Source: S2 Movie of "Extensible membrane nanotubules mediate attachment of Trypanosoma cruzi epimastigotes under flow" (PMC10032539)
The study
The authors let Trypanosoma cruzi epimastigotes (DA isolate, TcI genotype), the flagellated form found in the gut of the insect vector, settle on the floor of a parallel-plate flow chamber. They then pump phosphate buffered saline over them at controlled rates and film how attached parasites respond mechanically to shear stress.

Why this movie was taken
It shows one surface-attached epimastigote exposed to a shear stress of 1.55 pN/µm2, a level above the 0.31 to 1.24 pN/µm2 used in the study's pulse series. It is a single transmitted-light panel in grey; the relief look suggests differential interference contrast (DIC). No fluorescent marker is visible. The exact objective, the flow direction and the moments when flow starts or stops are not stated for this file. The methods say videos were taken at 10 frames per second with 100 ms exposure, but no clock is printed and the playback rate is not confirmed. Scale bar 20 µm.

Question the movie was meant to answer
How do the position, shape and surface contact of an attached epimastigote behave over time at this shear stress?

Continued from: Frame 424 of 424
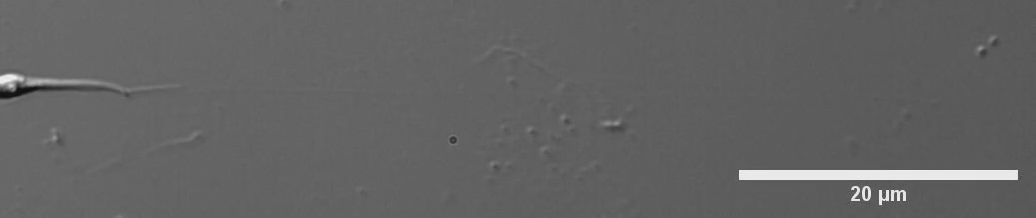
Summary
*T. cruzi* epimastigotes resist gut flow with adhesive contacts, while a stiff subpellicular microtubule cortex keeps the cell's shape. Flow direction is unstated, but drag toward the posterior end best fits this movie. The parasite holds until about frame 27, then slides posterior-end first, about 7 µm by frame 139, as a thread stays taut ahead of its flagellum and a far fainter line continues beyond it. The flagellum beats, probably tip to base, with little consistent link to net travel. Local hold fails at frames 190–199: the thread leaves the flagellar tip and the body runs about 4–5 µm per frame at frames 198–199, then is braked at frame 200. It recoils about 7 µm flagellum-first by frame 202, probably on the stretched tether, which never clearly breaks. It then rolls, stalls and slips to frame 234, rocks to frame 247, and creeps in steps to a near standstill from about frame 375, roughly 40 µm from its start. If one frame equals 100 ms, as the methods suggest, local failure comes near 19–20 s and the movie lasts about 42 s.

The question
Partly answered. Position changes in holds, slips and one large recoil rather than a single detachment (frames 27–54, 107–128, 190–202, 375–424). The cell stays spindle-shaped with granule spacing preserved during clear views; bending comes mainly from the flagellum, and apparent shortening at frames 202–208 is probably tilt. Surface contact weakens: frames 190–204 suggest lifting and rolling. Something brakes the cell until the end, most likely a long tether. A faint straight line ahead of the cell is present from the first frames to the last; its near end moves with the cell while its far end stays put, at least 13 µm ahead of the flagellum's starting position. It must therefore have lengthened from about 14 µm to more than 50 µm. A free cell at this shear stress should leave the field almost at once. The anchor itself is not resolved, flow timing is unknown, only one cell is shown, and its posterior part leaves the field late, so a detachment threshold cannot be set.

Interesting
1. The tether lengthens by about 40 µm, which could mean that drag draws membrane out of the cell, so it yields without being lost. Fairly sure of the lengthening, moderately sure of membrane. In neutrophils, pulling such tethers takes about 45 pN plus a speed-dependent resistance [PMC8230032], a force that drag on a cell this size could plausibly supply here. Test with a membrane dye, electron microscopy and optical-trap pulling.

2. The cell recoils about 7 µm at frames 201–202, which could mean the hold stores elastic energy. A companion movie shows a slower recoil when flow stops. Sure of the motion, unsure whether flow dropped or the cell sank into slower fluid. Record pressure and flow with the movie, stop flow abruptly, and compare beating cells with flagellar motility mutants.

3. The distal flagellum swings about 0.3 µm per frame at frames 203–247, after the thread has left its tip, but 0.1 µm or less before frame 190 and, on average, after frame 247. Tether load, and where it joins the flagellum, may set how freely it beats; the authors report reduced beating as a tether extends. Moderately sure. Test by pulling a bead on the flagellum at known force.

4. The flagellar tip swings past a small floor arc at frames 191–194. The arc is already there at frame 1, so it is older trail or debris on which the flagellum may have snagged. Unsure that it held the cell. Compare stalls on clean floors and on floors previously occupied by labelled parasites.

